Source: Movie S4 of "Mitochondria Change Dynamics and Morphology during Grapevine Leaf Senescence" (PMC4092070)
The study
The authors made grapevine plants (Vitis vinifera) that stably express a GFP targeted to mitochondria (β-GFP), and used confocal microscopy to examine the number, shape and movement of mitochondria in leaves of different ages, in leaves given a high dose of a cytokinin hormone, and in cell cultures.

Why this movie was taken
It is the treated half of a pair; the other movie shows an untreated control leaf. Stem cuttings with a still expanding leaf, from hydroponically grown plants, were given 100 µM of the cytokinin BA (6-benzylaminopurine), and leaves were analysed 12 days later. Mitochondrial movement was measured in epidermal cells. Green is GFP in mitochondria. The paper does not say what the red is; it is probably chlorophyll autofluorescence. Single panel, one frame every 1.6 s, 30 frames, 48 s of real time; playback at 7.5 frames per second is 12x normal speed. No scale bar or clock is visible.

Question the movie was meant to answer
What do mitochondria look like, and how do they move, in a leaf treated with a high concentration of cytokinin?

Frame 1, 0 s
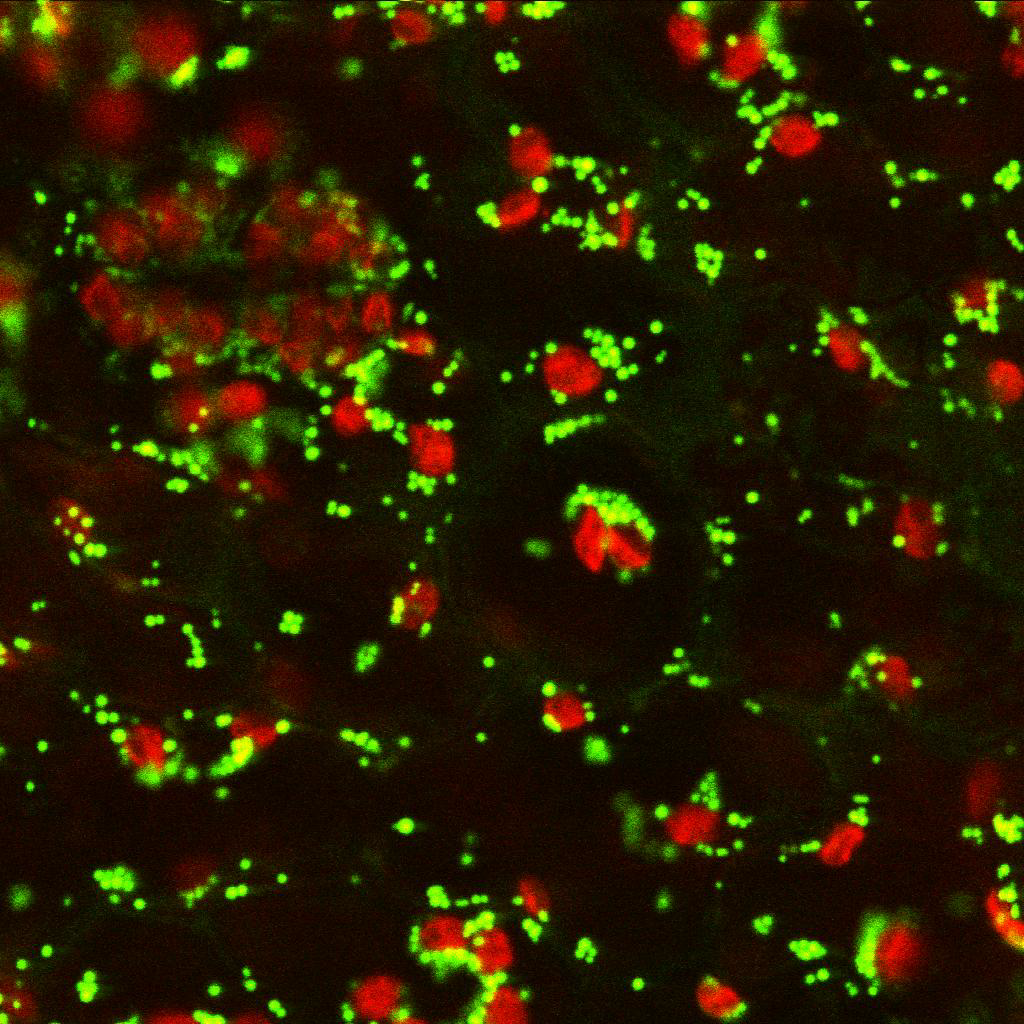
This is living grapevine leaf tissue, probably epidermis. In such cells a large vacuole presses the cytoplasm into a thin layer under the wall and a few strands, where mitochondria make ATP and exchange metabolites with plastids. In other plant cells, myosin XI motors carry mitochondria along actin filaments, with pauses and reversals, while fusion and division set their shape and number. The experiment asks what remains of this organisation 12 days after a very high dose of the cytokinin BA, which at such concentrations can act as a stressor and triggers programmed death in some plant cell cultures.

In this leaf the mitochondria are mostly separate, rounded bodies rather than long tubules; the few elongated profiles look largely like beads in a row, perhaps mitochondria lined up along a cytoplasmic strand. Many gather in clumps or press against plastids (probably chloroplasts, seen by chlorophyll), and one pair of plastids wears a dense cap of them. A crowded group of plastids is probably a stomatal guard-cell pair or underlying mesophyll. β-GFP remains concentrated in discrete organelles, so they have not broken down wholesale. Small round mitochondria are common in healthy green plants (PMC4585081), so roundness alone doesn't prove stress. The paired untreated leaf (Movie S3), however, has many rods and short branched tubules, so the rounding goes with BA in this one pair of fields. One frame cannot show motility.

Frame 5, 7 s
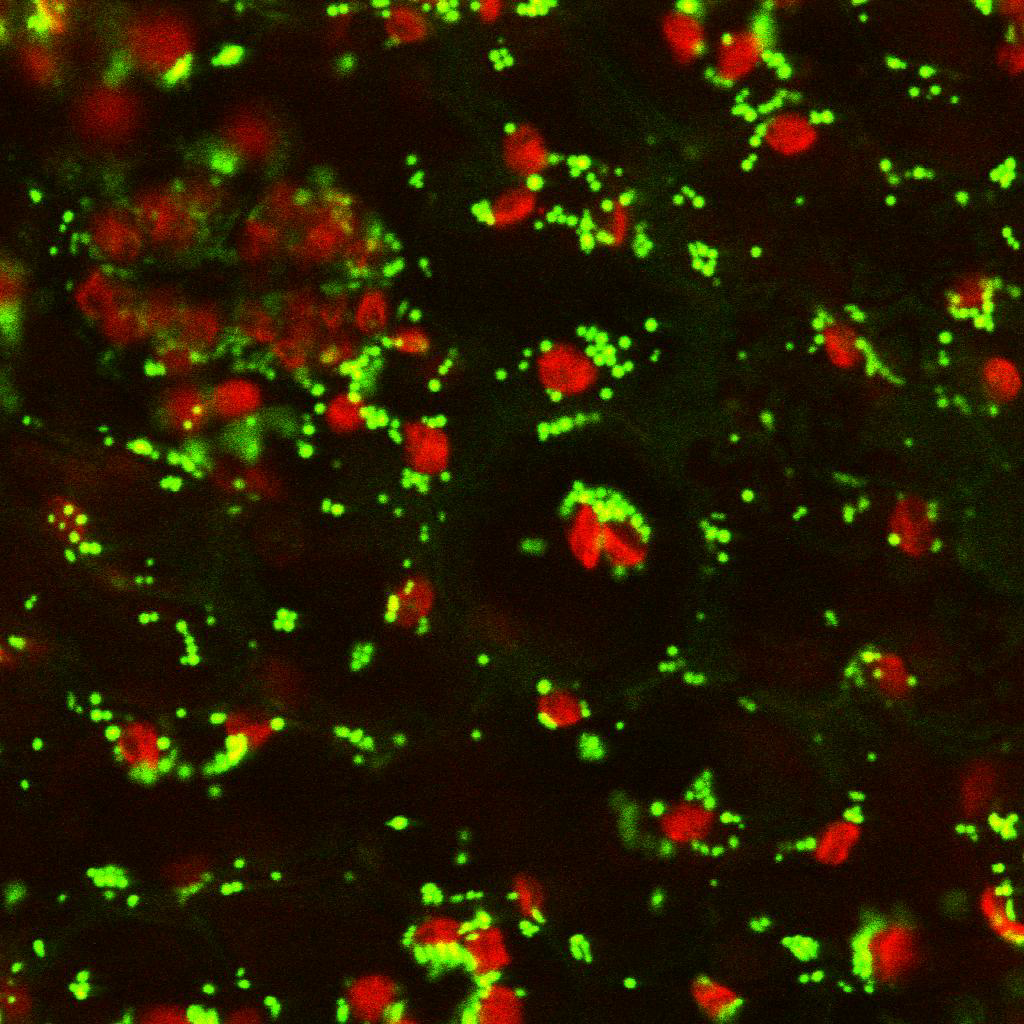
Long-range mitochondrial transport is essentially at a standstill across these cells. The plastids and mitochondria shift together by a small amount, which is drift of the leaf or stage. Once that is set aside, the clumps, the beaded rows and the cap on the plastid pair keep almost the same arrangement for 7 s, and a typical mitochondrion shifts by only about a tenth of its width. A small minority, roughly one in fifty, moves more than half a width without travelling along a strand; one small two-bead body outside the crowded plastids turns in place. None visibly fuses or divides, and a slight jolt of the tissue at 7 s scatters nothing.

In Arabidopsis root hairs, mitochondria average about 0.6 to 4 µm/s (PMC2694364), enough to cover several body lengths in this time, and in the paired untreated leaf (Movie S3) many rods and tubules shift and bend within seconds. A shared pause is possible but unlikely in so many cells at once. More probably, myosin-actin transport has failed through disrupted actin or low ATP, or the organelles are tethered to each other and to plastids. Retained β-GFP doesn't prove that they still respire.

The crowded plastids form two banks flanking a dark slit, which favours a guard-cell pair.

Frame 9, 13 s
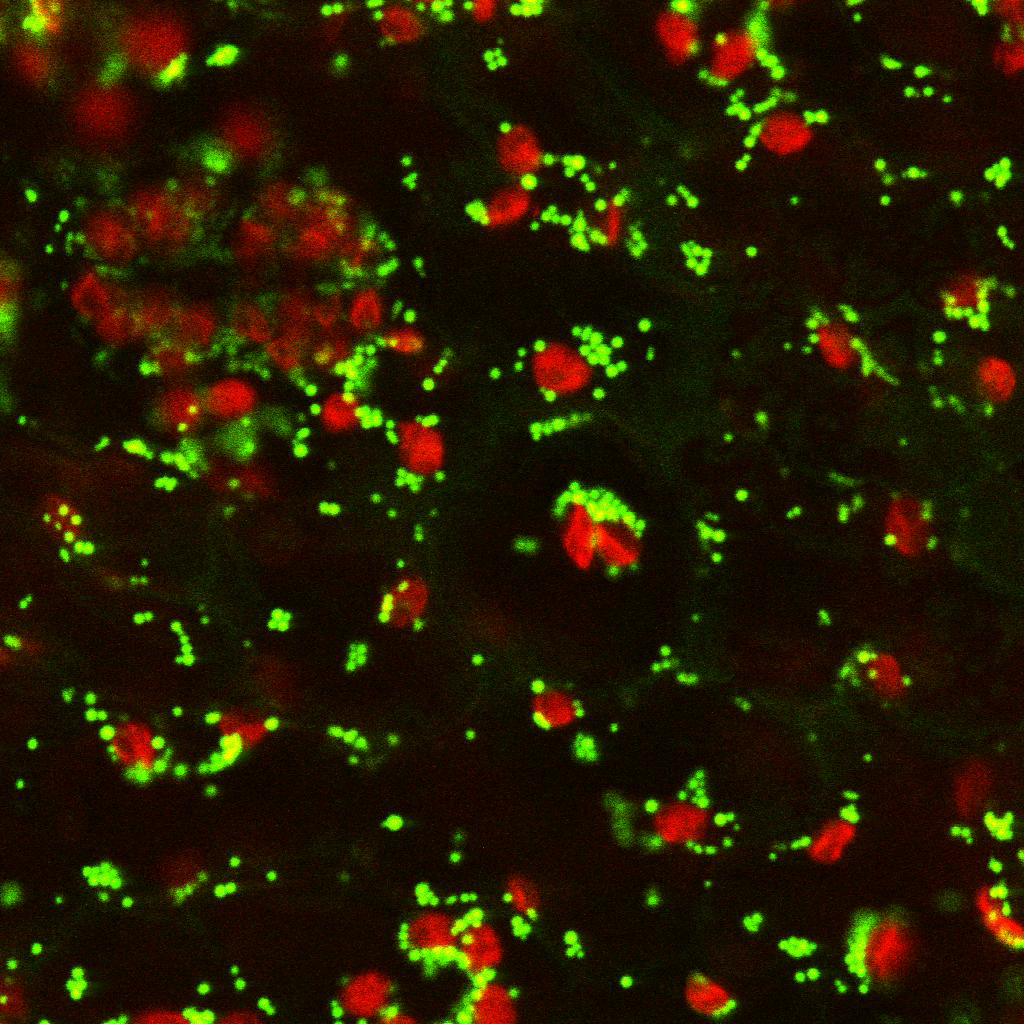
The standstill of long-range transport now extends to 13 s, which makes a shared brief pause still less likely. Once the small common drift is set aside, the cap on the plastid pair, the beaded row beside the neighbouring plastid and most clumps keep the same arrangement. A few groups do rearrange locally. One compact five-bead clump begins to open after about 11 s, its largest bead easing away from some neighbours, and two mitochondria beside the probable guard cells, about one body width apart at 7 s, come into contact by 13 s. No fusion or division is clear.

Most isolated mitochondria hold their places, including small ones well away from any plastid or clump. Tethering to plastids or to each other therefore cannot explain the whole arrest, so a general loss of actin-myosin transport becomes the better guess. Most don't wander freely either, so something probably still confines them, such as the crowded, thin cytoplasm or anchoring to the remaining cytoskeleton or ER.

In other plant cells, fusion depends on moving mitochondria meeting. Lost motility could thus help keep these rounded organelles separate, though touching neighbours in the clumps also stay distinct.

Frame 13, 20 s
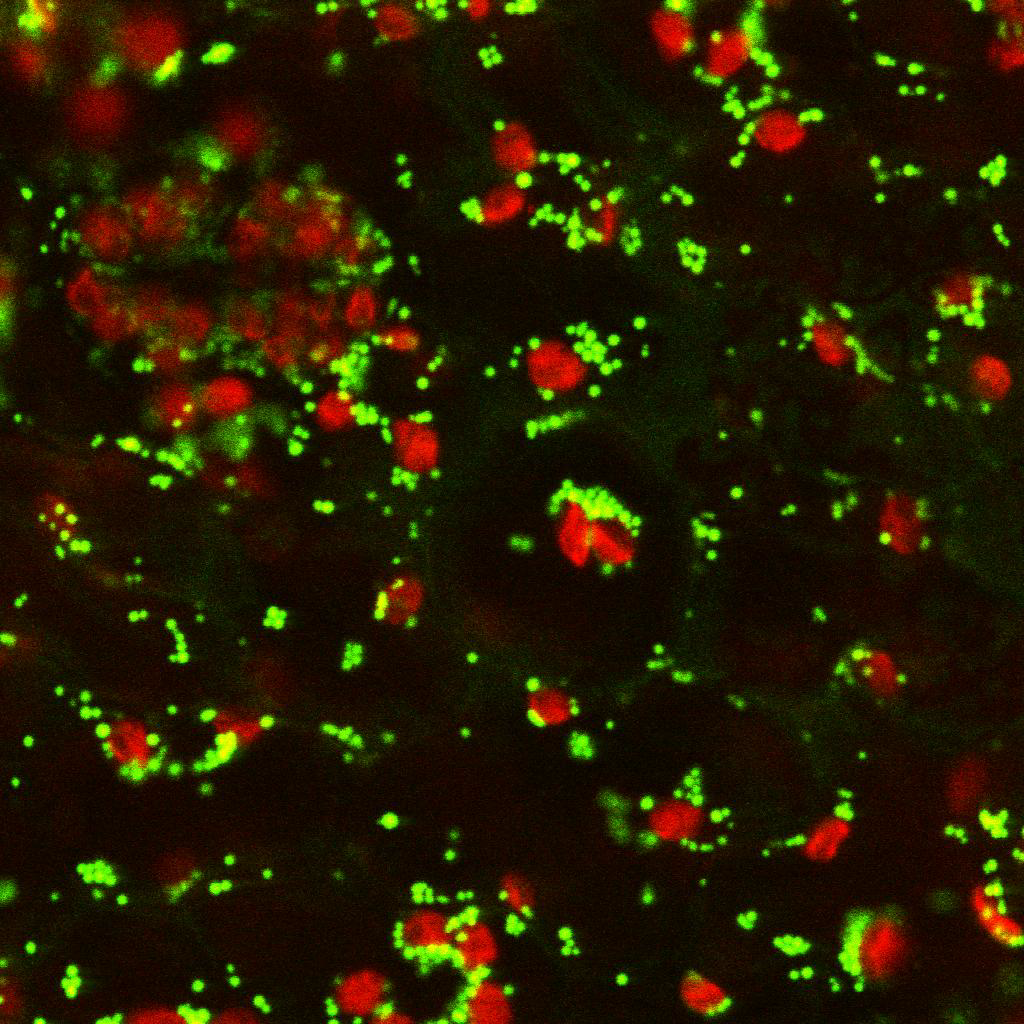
The mitochondria remain without long-range transport through 20 s. Once the small shift shared by the whole tissue is discounted, four-bead clusters, the curved row and the cap on the plastid pair keep their arrangement, also at the steps in between, so the stillness doesn't hide long there-and-back trips lasting a few seconds. It is not bead for bead everywhere. The five-bead clump that began to open loosens further into a zigzag; a single bead at the edge of another clump nudges against it at about 15 to 16 s and stays in contact; and the two-bead body outside the probable guard cells keeps turning. These movements cover a body width or less.

The plastids hold their spacing too, and most lone mitochondria between them aren't swept along. Bulk cytoplasmic streaming therefore seems to be missing, along with directed transport of single organelles, while local wiggling persists in a few. In Arabidopsis mesophyll cells, directed travel needs actin but wiggling does not (PMC7935954), so this combination is what failed actin-based transport could look like. Damaged actin or too little ATP for the motors remains a guess. The frames can't separate these causes, or distinguish living but stressed cells from dying ones.

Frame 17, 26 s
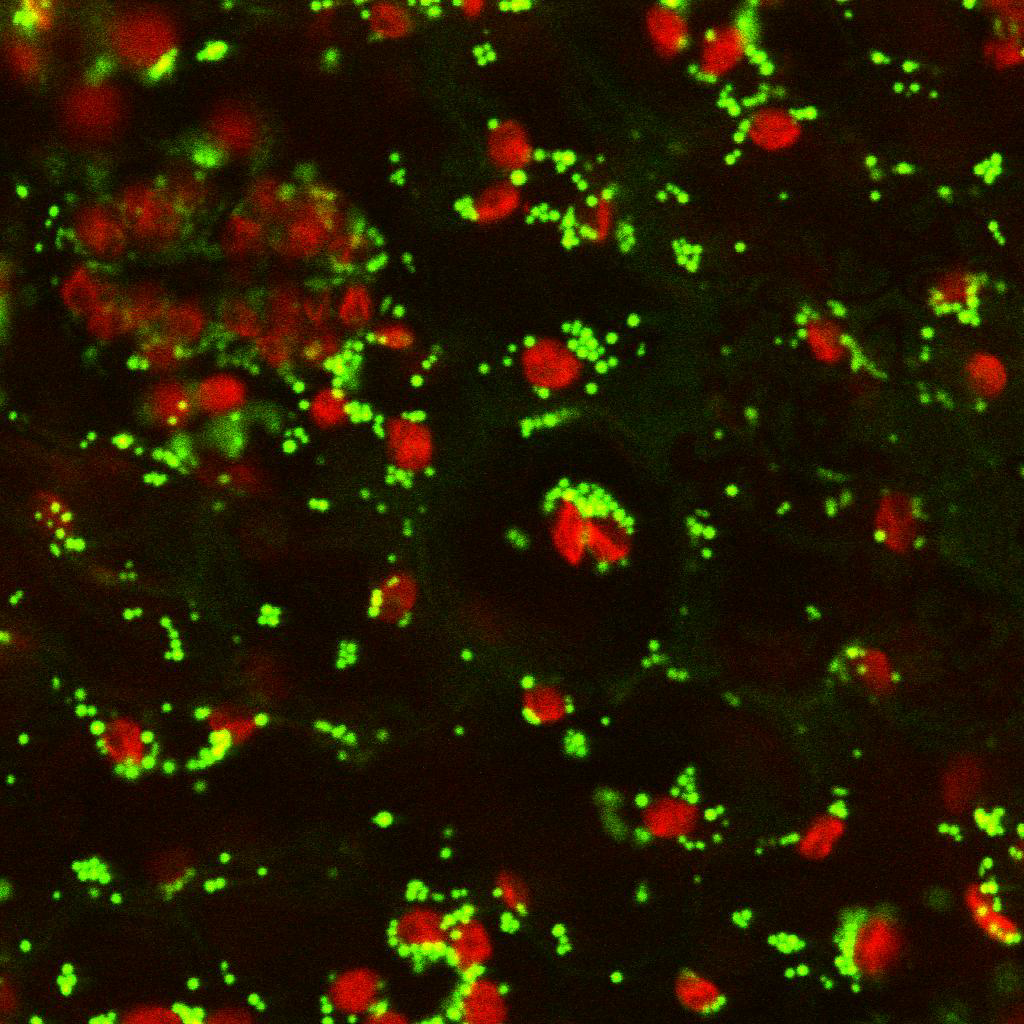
The arrest of transport looks like a settled state rather than a decline in progress. Over these 6 s most mitochondria shift only with the whole tissue, keeping their places in the four-bead clusters, the curved row and the cap on the plastid pair. Transport doesn't wind down during the recording: it was already absent in the first seconds, so light damage building up during the movie is an unlikely cause, though exposure beforehand can't be excluded.

A few mitochondria do move locally. A two-bead pair beside the capped plastids turns by about 30° between 20 and 26 s, the two-bead body near the probable guard cells keeps tumbling, and one lone mitochondrion shifts by most of a body width between 20 and 23 s, then pauses. Small, irregular moves of this kind fit thermal wiggling or a loose hold better than motor-driven runs.

The mitochondria don't visibly swell, burst or release β-GFP, so no acute collapse is under way at this timescale. Even beads that roll around their neighbours do not merge, so contact alone isn't leading to visible fusion. In other plant cells, fusion also needs active membrane machinery and energy, so low ATP or a weak membrane potential could explain both the immobility and the persistent separation. That is a guess, since β-GFP reports neither, and fusion may simply be too rare to catch in 26 s.

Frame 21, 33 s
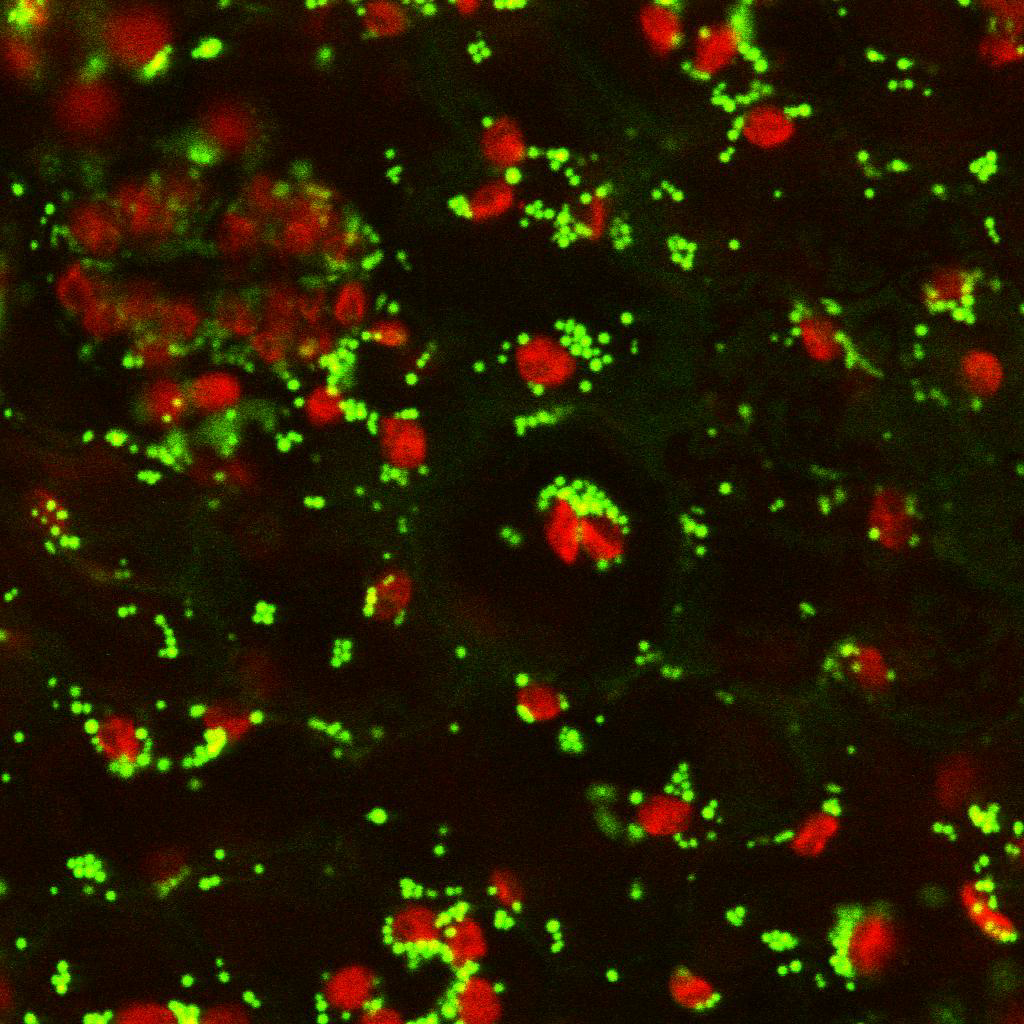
Most mitochondria are still arrested at 33 s, moving together with the tissue while the four-bead clusters, the curved row and the cap on the plastid pair stay in register. A small set keeps rearranging. Just outside the probable guard-cell pair, the two-bead body that has been turning since the start swings down against its larger round neighbour by 33 s without visibly merging. Elsewhere, the bead that had been touching a clump pulls clear at about 31 s. These are moves of about a body width or less, so they look like local wiggling rather than motor transport, and show that confinement is uneven.

The slight wandering of the rest matters. A loose particle of mitochondrial size in water would diffuse several body lengths in half a minute, whereas a typical mitochondrion here strays by only about a fifth of its width, so even lone mitochondria must sit in resistant or anchoring surroundings. In energy-depleted yeast, cytoplasm becomes more solid-like (PMC4850707). Something similar here, alongside inactive motors, is a guess, and ordinary cytoplasmic crowding or tethering to ER or actin could suffice.

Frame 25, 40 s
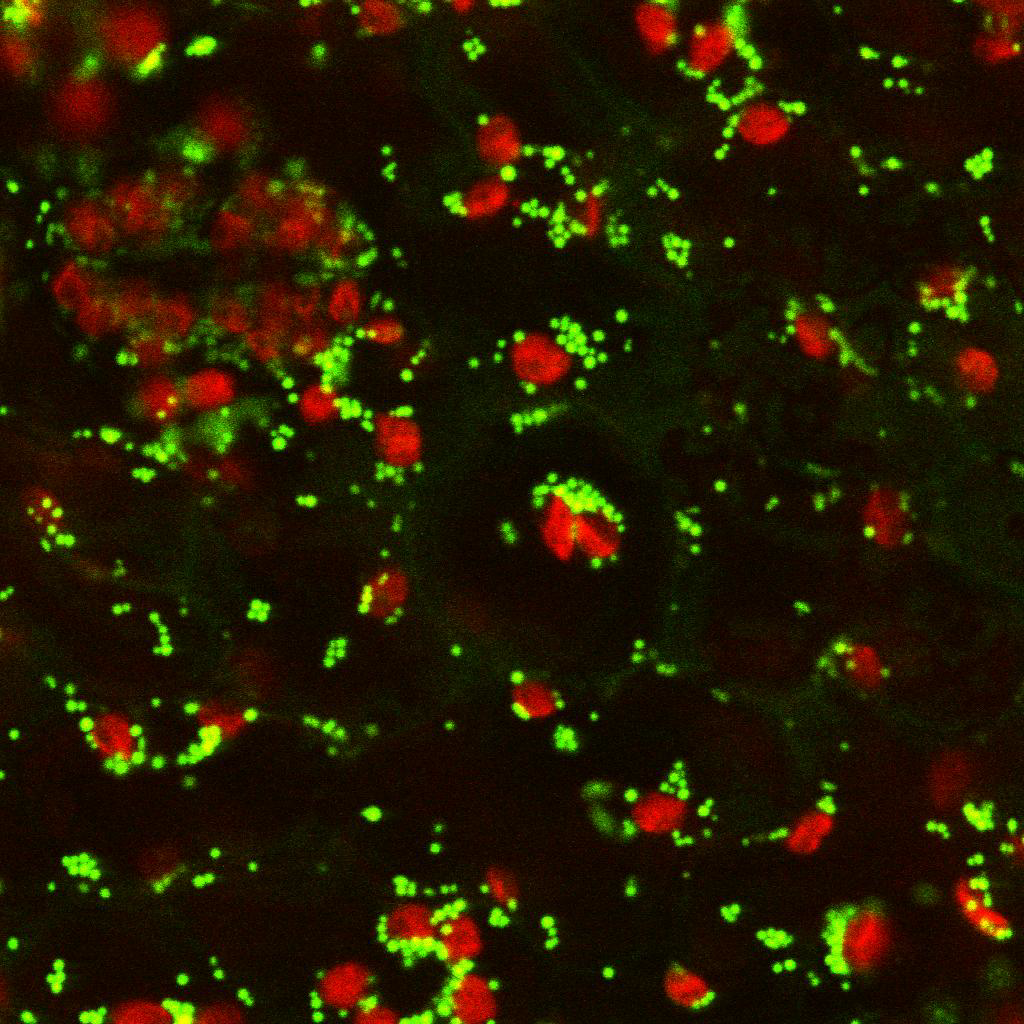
Most mitochondria stay arrested through 40 s. The plastids shift with them as the whole tissue drifts. Apart from that, the four-bead clusters, the curved row and the cap on the plastid pair keep the same members in the same order. The exceptions stay local: the two-bead pair beside the capped plastids turns steeply between 36 and 40 s, and the once compact five-bead clump is now strung out as a short bent chain with all its beads still attached.

This bears on how the groups may have formed. No mitochondrion is being carried into a group from a distance, so most groups were probably assembled before filming, yet a clump can open into a row by local shifts alone. One possibility is that longer mitochondria divided and, without transport, their products stayed beside one another as tight clusters and short rows. Alternatively, separate mitochondria gathered while motors still worked and then stuck. No division or long-range gathering is seen here, so the movie can't choose between them.

In lace-plant leaf cells undergoing developmental death, mitochondria first aggregate, then stop moving, and only afterwards lose membrane potential (PMC3118178). That sequence resembles this leaf, but these frames don't show that its cells are committed to dying.

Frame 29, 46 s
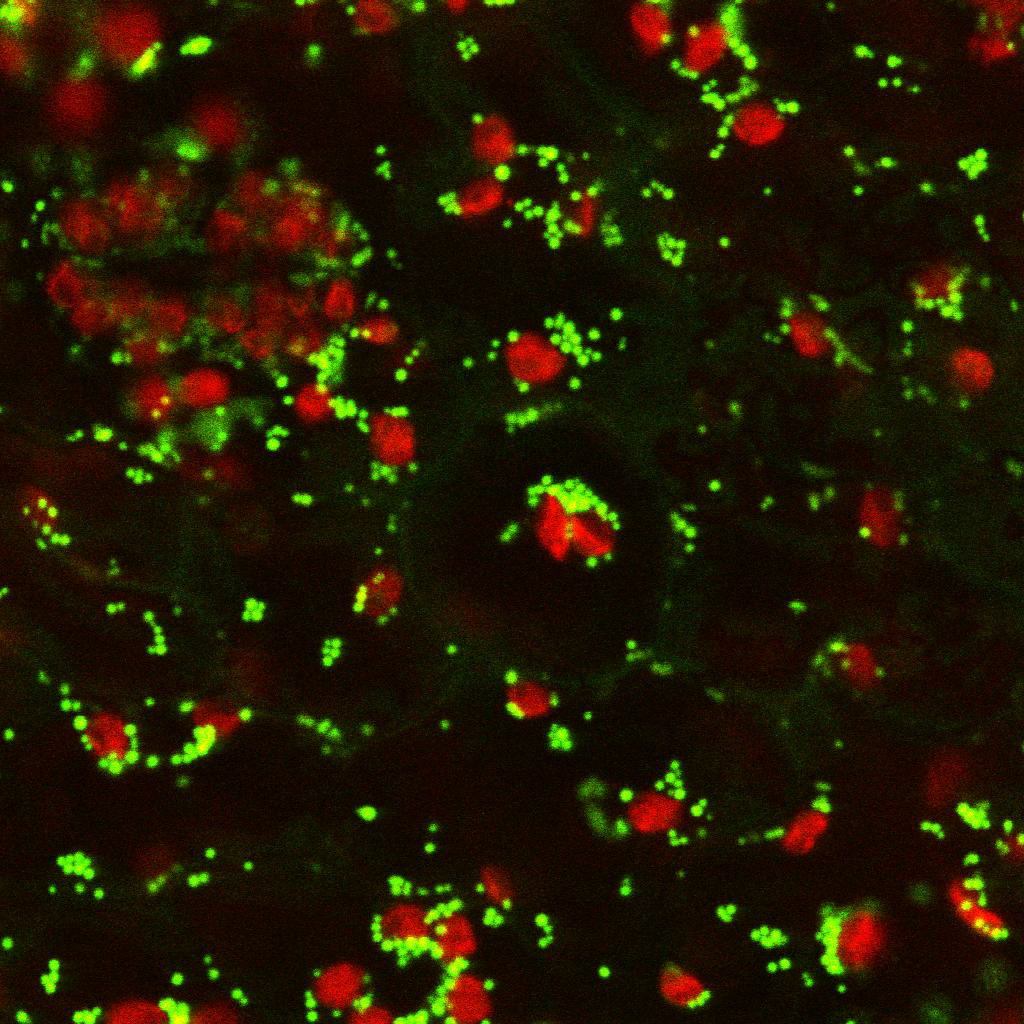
Most mitochondria hold their arrangement without visible long-range transport, even after a mechanical disturbance. Near 41 s the tissue jerks during the scan, briefly smearing mitochondria and plastids together. By 43 s the four-bead cluster, the curved row and the cap on the plastid pair are back in the same arrangement. The jolt neither scatters the groups nor sets off streaming, which fits organelles held by one another, by crowded cytoplasm or by remaining ER and cytoskeleton.

The hold isn't absolute. The two-bead pair beside the capped plastids, which has been turning since about 20 s, swings past upright to the opposite tilt between 45 and 46 s, shifting by about half a body width. One lone mitochondrion has by now crept about two body widths from its starting place, the farthest clear displacement among those that could be followed. Thermal motion or a flexible attachment probably explains most of this; slow residual motor transport of the creeping one can't be excluded.

Rounded, clustered mitochondria thus persist with transport lost or strongly suppressed; actin damage or low ATP remain guesses. The paired untreated leaf (Movie S3) has moving rods and tubules, so the state goes with BA in this pair, but one field of each is thin evidence for cause.

